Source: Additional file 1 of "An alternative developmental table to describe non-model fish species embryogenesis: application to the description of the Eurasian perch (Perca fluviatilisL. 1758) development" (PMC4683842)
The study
The authors describe the development of the Eurasian perch, a freshwater fish, from fertilization to first feeding at 13 °C, using live microscopy, time lapse and histology, to build a table of stages.

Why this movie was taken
It records the cell cleavage period in living, unstained eggs, fertilized in vitro and still held together by their jelly coats. Transmitted light, low magnification (2×), single view with several eggs. Each egg has a thin chorion inside a thick jelly coat with fine tubular structures, a yolk carrying a lipid droplet, and the blastoderm cells at one pole (animal pole). Four sequences are joined; cool water was added between them to stay near 13 °C, so jumps may occur at the joins. The first sequence (to 15 s of the movie) has one image every 2 min, the other three one every 30 s. No clock or scale bar; the zygote is about 0.98 mm wide without jelly coat.

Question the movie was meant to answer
How do the cells and the yolk behave during the cleavage period, and does this behaviour change with time?

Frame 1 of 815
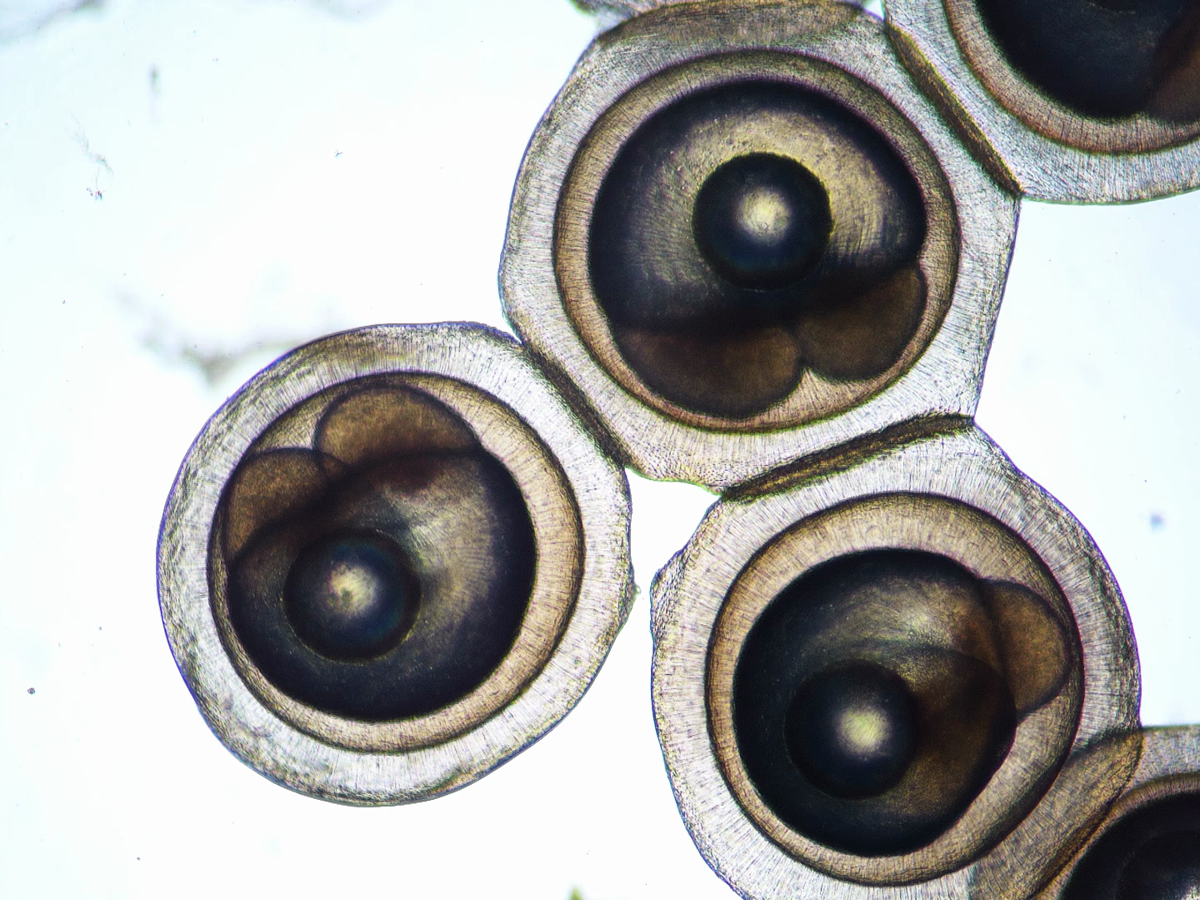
These perch embryos are in early cleavage, when the fertilized egg divides rapidly without growing. As in other teleosts, cleavage is meroblastic: an actomyosin furrow cuts the cytoplasmic cap at the animal pole, while the yolk stays undivided. In zebrafish, the microtubule asters that grow out after mitosis set the plane of this furrow, and its contractile band stops at the yolk instead of closing into a ring [PMC12916326]. Early blastomeres in such eggs typically remain open to the yolk beneath them. Maternal RNAs and proteins generally drive these first cycles, which alternate DNA replication and mitosis in near synchrony. The yolk holds the nutrient store, and its large lipid droplet adds fuel and probably buoyancy. The chorion and thick, finely striated jelly coat protect each embryo and bind it to its neighbours, as in perch egg ribbons.

Here each of the three well-seen embryos shows two rounded blastomeres on its yolk, separated in two of them by a deep cleft; in the third, one cell bulges in profile and the other seems to lie over the yolk. This fits the two-cell stage, though a four-cell embryo seen edge-on could hide a second pair. The domed cells suggest high cortical tension, perhaps between divisions, but one frame cannot fix the cycle phase.

The movie will test whether cell rounding, division and yolk movements are coupled, and whether their rhythm changes as cleavage proceeds.

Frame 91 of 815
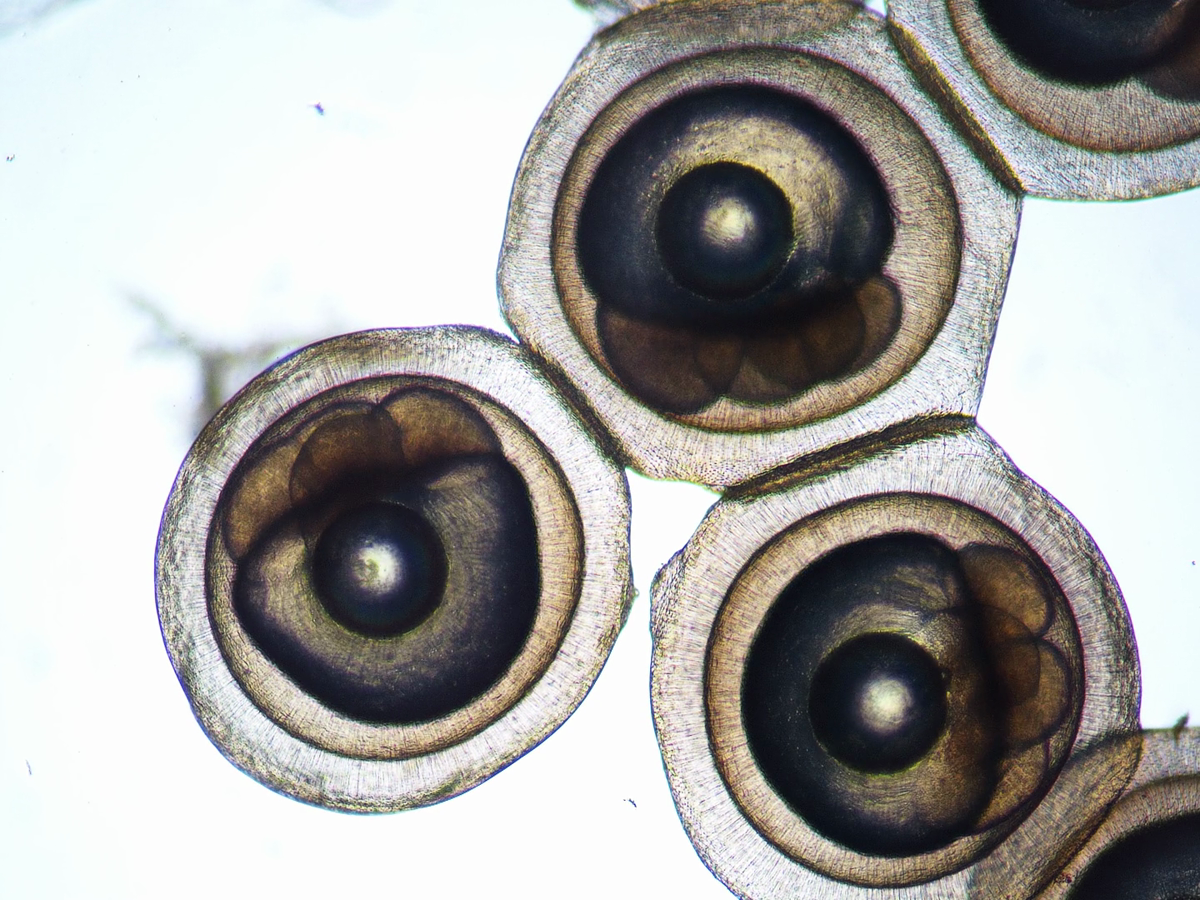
The embryos have probably completed the second cleavage, passing from two blastomeres to about four. Overlap hides some cells, but the new divisions support the earlier two-cell reading.

Each embryo first relaxes: its two rounded cells flatten against each other and the cleft between them becomes shallow, probably through lower cortical tension and increasing contact. New furrows then cut into the flattened caps, appearing earlier in the two lower embryos than in the upper one, so each embryo keeps its own clock. In other teleosts this second furrow forms at right angles to the first, guided by spindle asters. As furrows deepen, the daughters round up again, giving the separate domes now visible.

The yolk changes shape too. Late in the interval it draws in beside the blastoderm margin, most clearly in the upper embryo, where a notch now separates cells from yolk. Tension in a cortex shared by blastomeres and yolk could explain this coupling, though some of the yolk and droplet displacement may be the embryo turning inside its chorion.

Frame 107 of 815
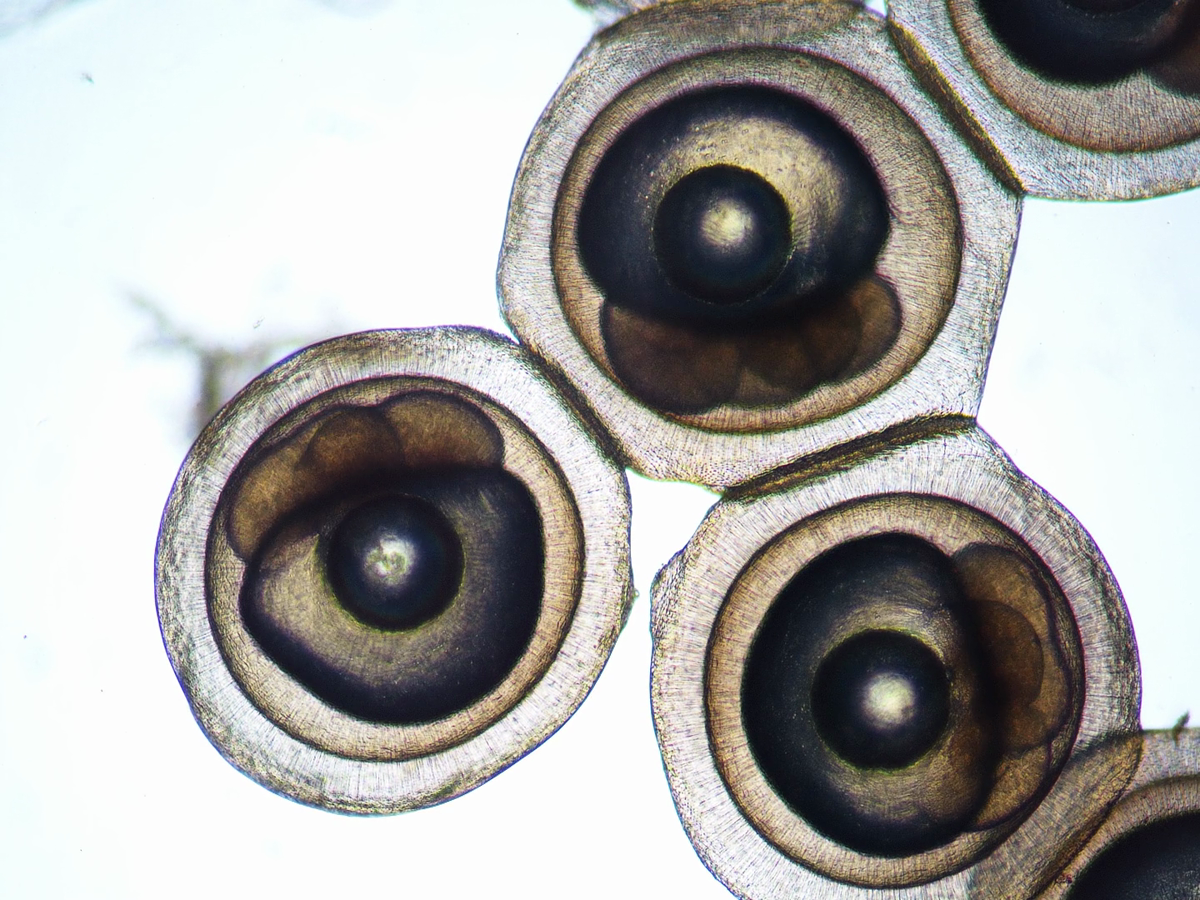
The blastomeres have moved from the rounded phase that follows cleavage into a relaxed, adherent phase, and no new furrow is visible. In all three embryos the domes settle against one another. The cleft in the left embryo becomes shallower, the scalloped outline of the lower-right one smooths, and cell borders grow fainter in the upper one. Falling cortical tension after cytokinesis, with growing adhesion between daughters, would explain this. It repeats the flattening seen before the previous furrows, so rounding and relaxation probably follow the division cycle.

The yolk does not relax at the same time. In the left embryo, the cap margin draws inward, the notch beside it sharpens and the yolk shoulder becomes more pointed, while the lipid droplet shifts slightly away from that side. Yolk constriction therefore seems to lag behind or outlast cell rounding, perhaps because actomyosin tension persists in the yolk cortex or at the margin. A slight turn of the embryo could add to the displacement, but would not by itself explain the cells flattening in all three.

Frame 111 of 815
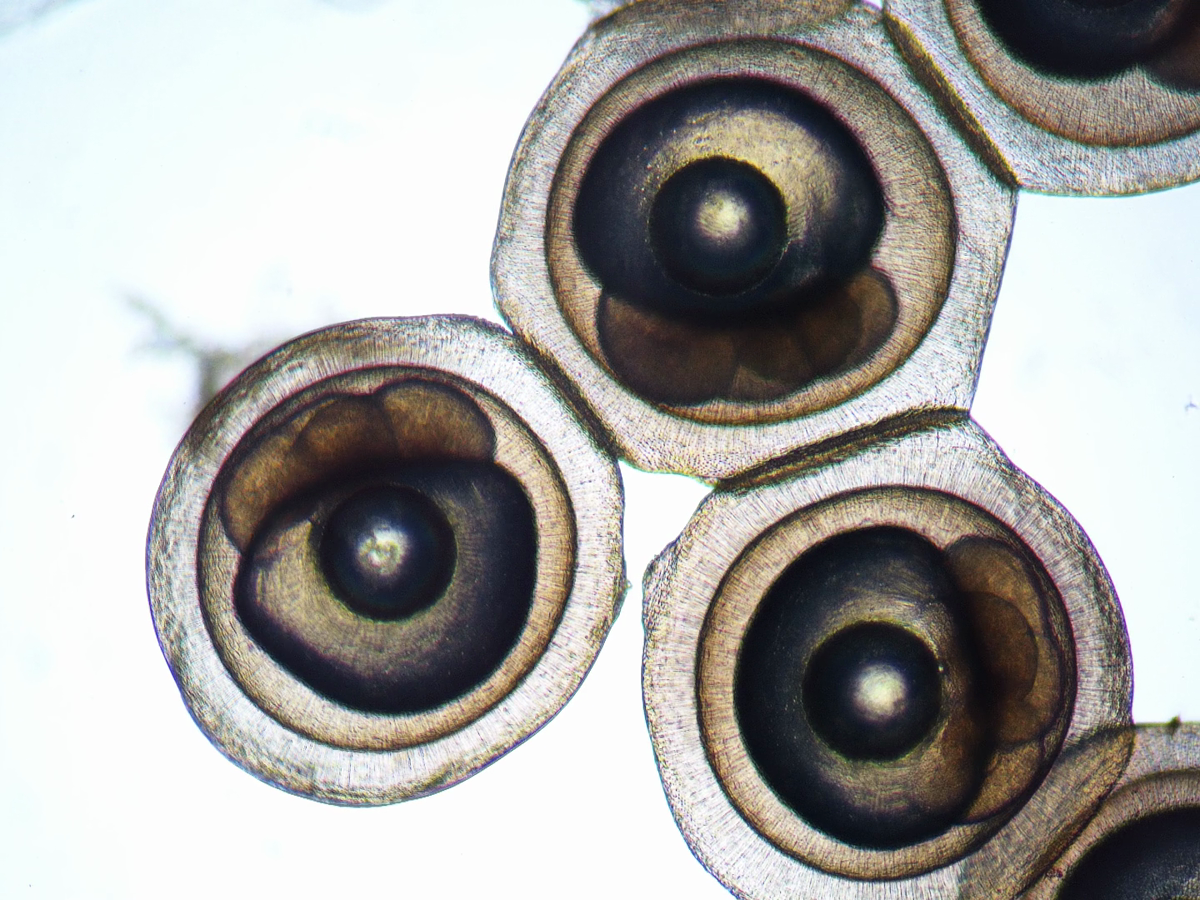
The four-cell-stage embryos remain in the relaxed, adherent phase between cleavages. In all three, the blastomeres keep their contacts and broad outlines, and no new furrow can be made out. The clefts in the left embryo may be slightly clearer, but the change is too small to show that the cells have begun to round up again. Nuclei and chromosomes cannot be seen here, so DNA replication or spindle assembly could be under way without changing the cell surface.

The left embryo's yolk also keeps its pointed shoulder and the notch beside the cell margin. This fits cortical tension that is sustained rather than a brief twitch, although so short a stretch is weak evidence, and an embryo held at a slight tilt would look similar. The whole egg cluster moves together, chorions and jelly coats included, probably because the dish was disturbed or drifted, so this displacement says nothing about yolk contraction.

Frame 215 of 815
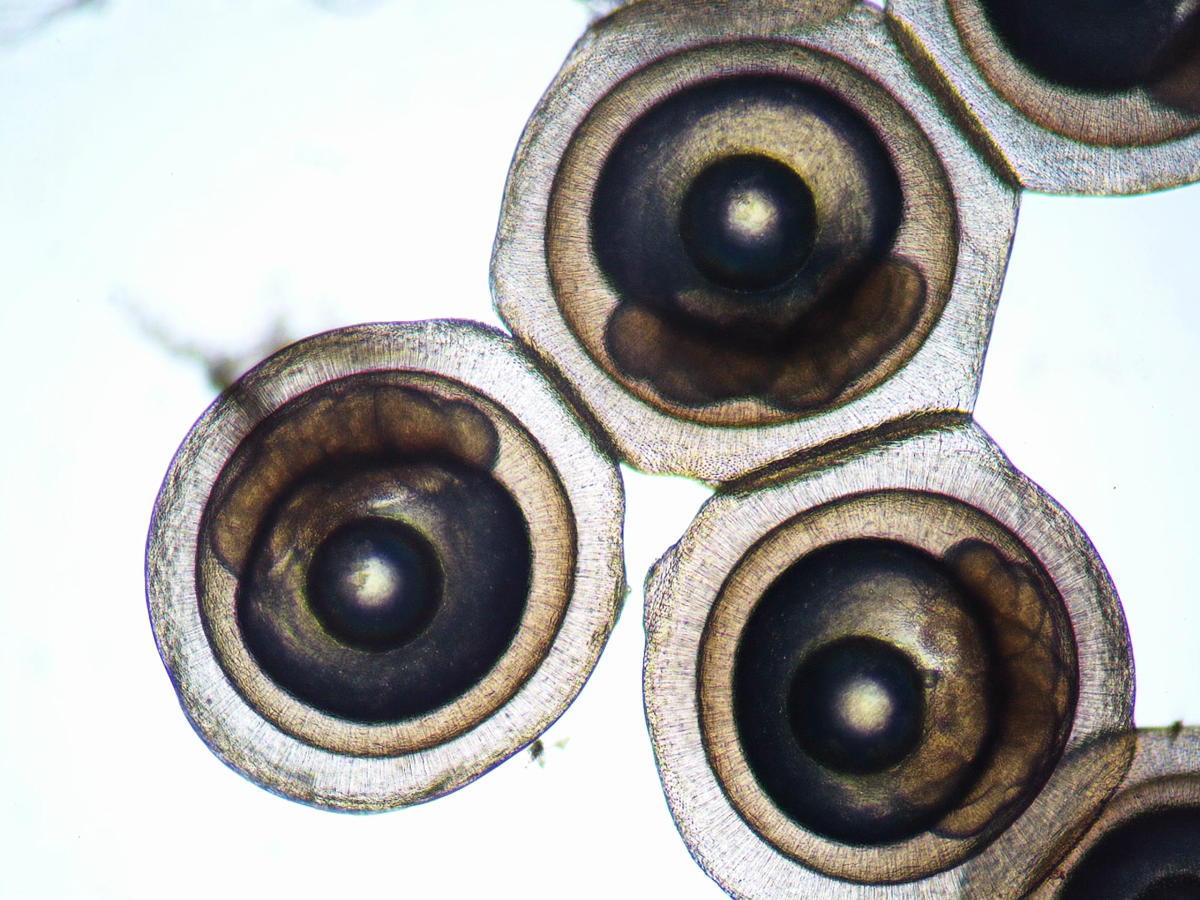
The embryos complete another division cycle and start the next: third cleavage takes them from about four to eight cells, and the fourth is probably now under way. The blastomeres first flatten into smooth caps, then new furrows split them and the smaller daughters round up as separate domes. They next settle together again, and finally the margins become scalloped by smaller lobes, most clearly in the lower-right embryo. The caps do not obviously enlarge, consistent with cleavage without growth. This repetition strengthens the link between cortical tension and the cell cycle, probably through cyclic Cdk1 and Rho-actomyosin activity.

The yolk also changes shape repeatedly. It is angular or elongated while the cells are flattened, and becomes rounder as the latest furrows appear, especially in the left embryo. Its pointed shoulder is therefore better read as part of a recurring deformation than as sustained tension. A wave of contraction through the yolk cortex could cause this, although slight turning of the embryos also contributes to the changing outlines.

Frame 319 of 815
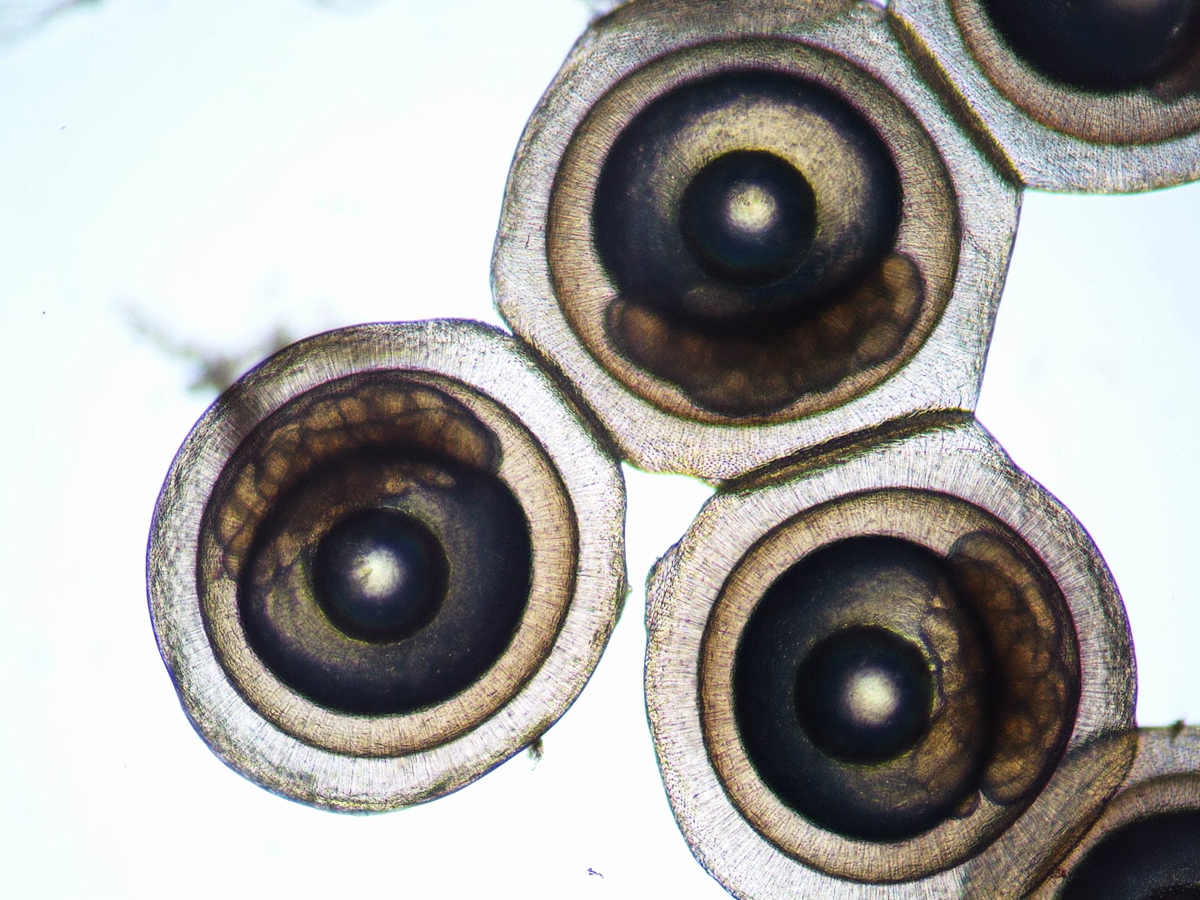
The embryos finish the fourth cleavage and pass through what is probably the fifth, reaching roughly 32 cells, though overlap prevents a count. The daughters first round into separate lobes, then flatten into smooth-edged caps, before new furrows divide them into a mosaic of smaller cells, clearest in the left embryo. The last domes bulge less than those of earlier cycles, probably because smaller cells share more contacts, while the cap stays about the same size. Cycling Cdk1 activity, driving spindle assembly and changes in actomyosin tension, probably underlies the rhythm.

The yolk repeats its cycle too. In the left embryo it becomes angular and pointed beside the cap margin as the lobes subside and the cells flatten, then rounds up as the next furrows form. In the lower-right embryo, the cap margin overlying the yolk draws back and later spreads out again. This supports a recurrent contraction of the yolk cortex or margin, offset from cell rounding, although tilting of the embryo could contribute.

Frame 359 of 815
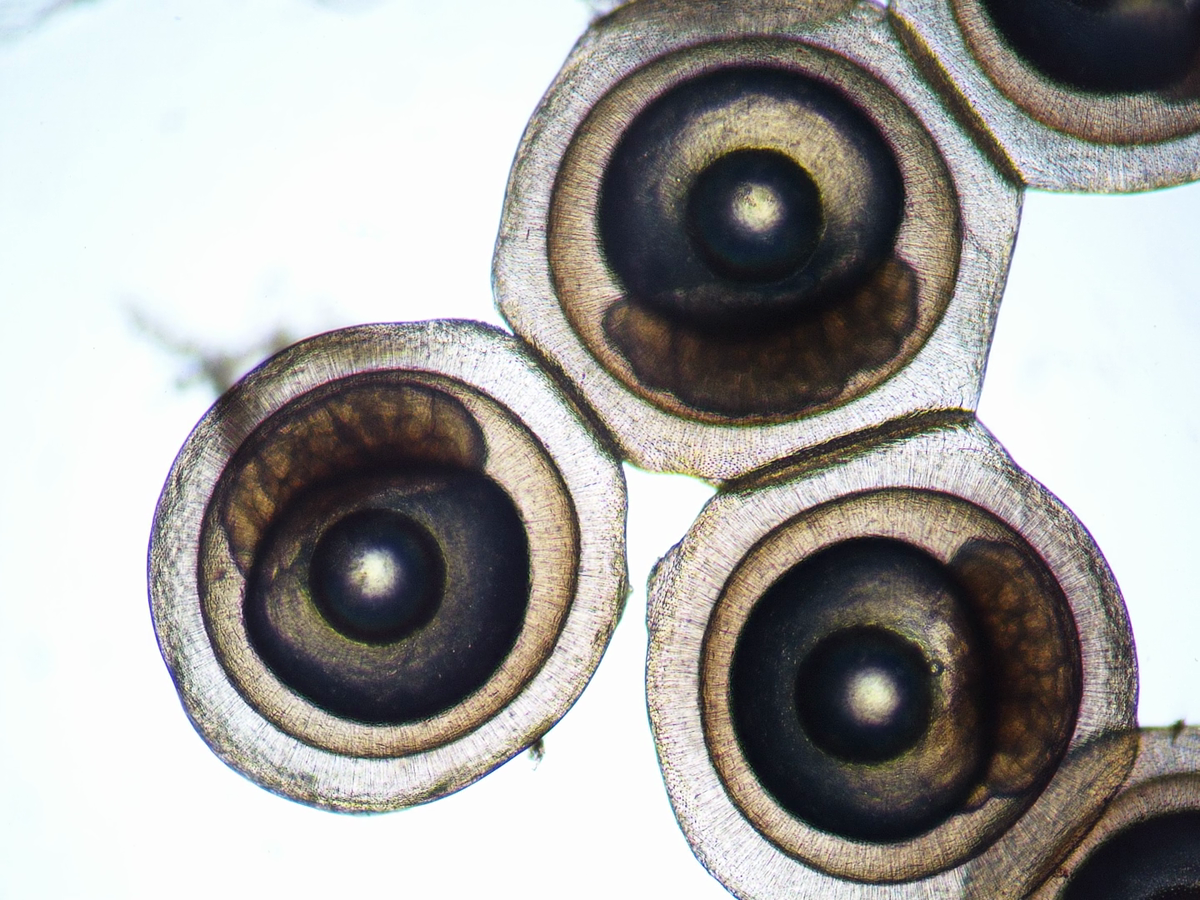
The embryos are in another contraction phase of the rhythm, in which the yolk deforms while the blastomeres lie pressed together. In the left embryo the cells overlying the yolk draw back quickly, then the retracted state persists: the cap becomes taller and more compact, its cells look elongated away from the yolk, and the yolk flattens beneath them with pointed shoulders. Both ends of this cap move inward, so real shortening is more likely than tilt alone. The lower-right margin also retreats, while the upper yolk becomes egg-shaped and then partly rounds up, so the embryos are not in exact step.

An actomyosin contraction in the yolk cortex or blastoderm margin probably gathers the cap, and might also help move cytoplasm toward the cells; no such flow is visible. By the end, small lobes return along the upper cap and the lower-right cap shows a finer mosaic, suggesting that the next cleavage, probably the sixth, is beginning. The deformation therefore still cycles with division at this stage.

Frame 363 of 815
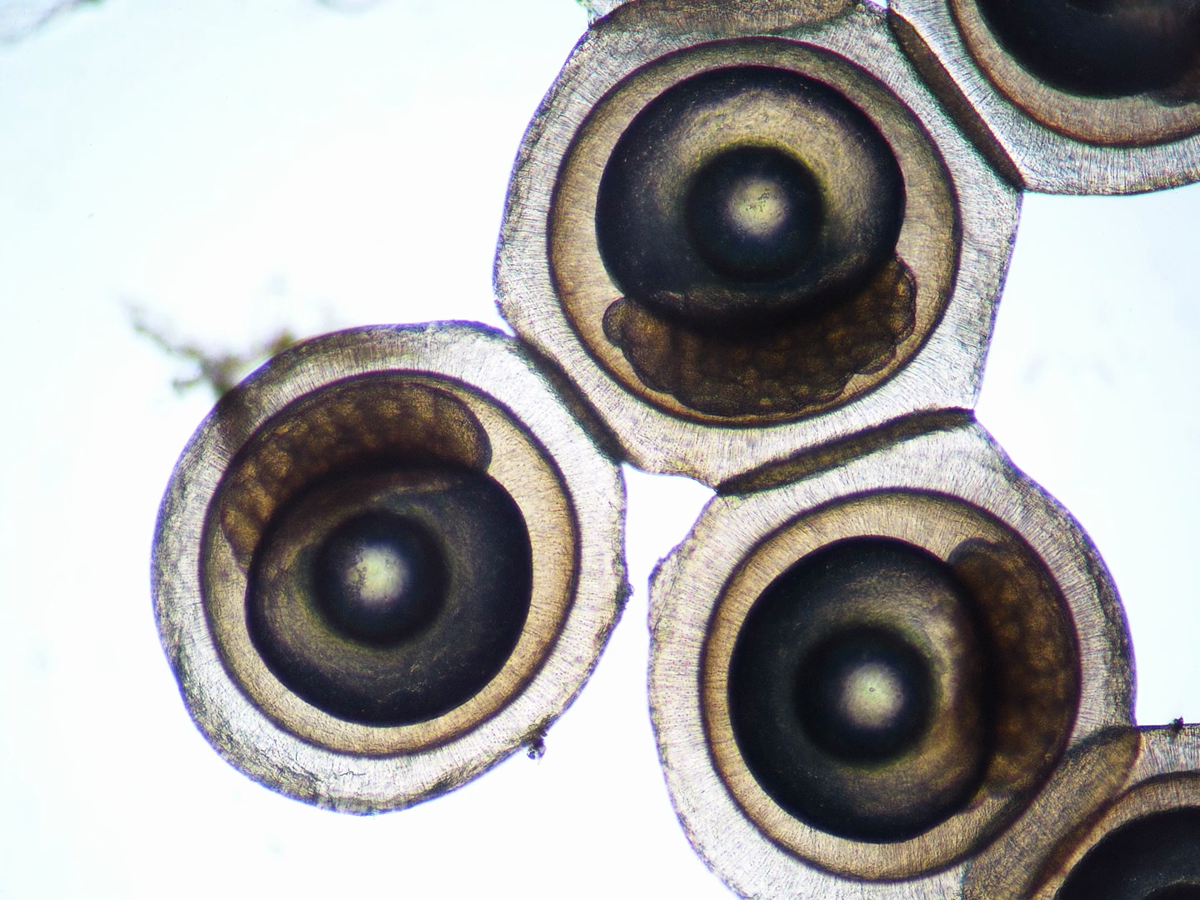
The embryos probably advance through the sixth cleavage, but the cut to the second sequence falls about here, so an unknown time has passed and the focus has changed too. In the upper embryo the cap edge becomes more deeply scalloped, with a distinct rounded lobe at one margin, as expected when new furrows form and daughters round up. These lobes continue the shallow ones already present just before the cut, so little time was probably lost. In the left embryo the tall cells that pointed away from the yolk give way to shorter, blockier ones, and the yolk shoulder looks softer. In zebrafish, the sixth cleavage is horizontal and stacks the cells in two tiers; a similar division here would explain the shorter cells, but the refocusing prevents certainty.

The yolk seems to be easing from its contraction as lobes return, in keeping with the earlier rhythm, although the join hides how fast. The lower-right cap is too blurred to compare. In the first sequence each 2 min image fills four movie frames, so one movie frame stood for 30 s. If the new 30 s images fill one frame each, the embryos' pace on screen will be directly comparable.

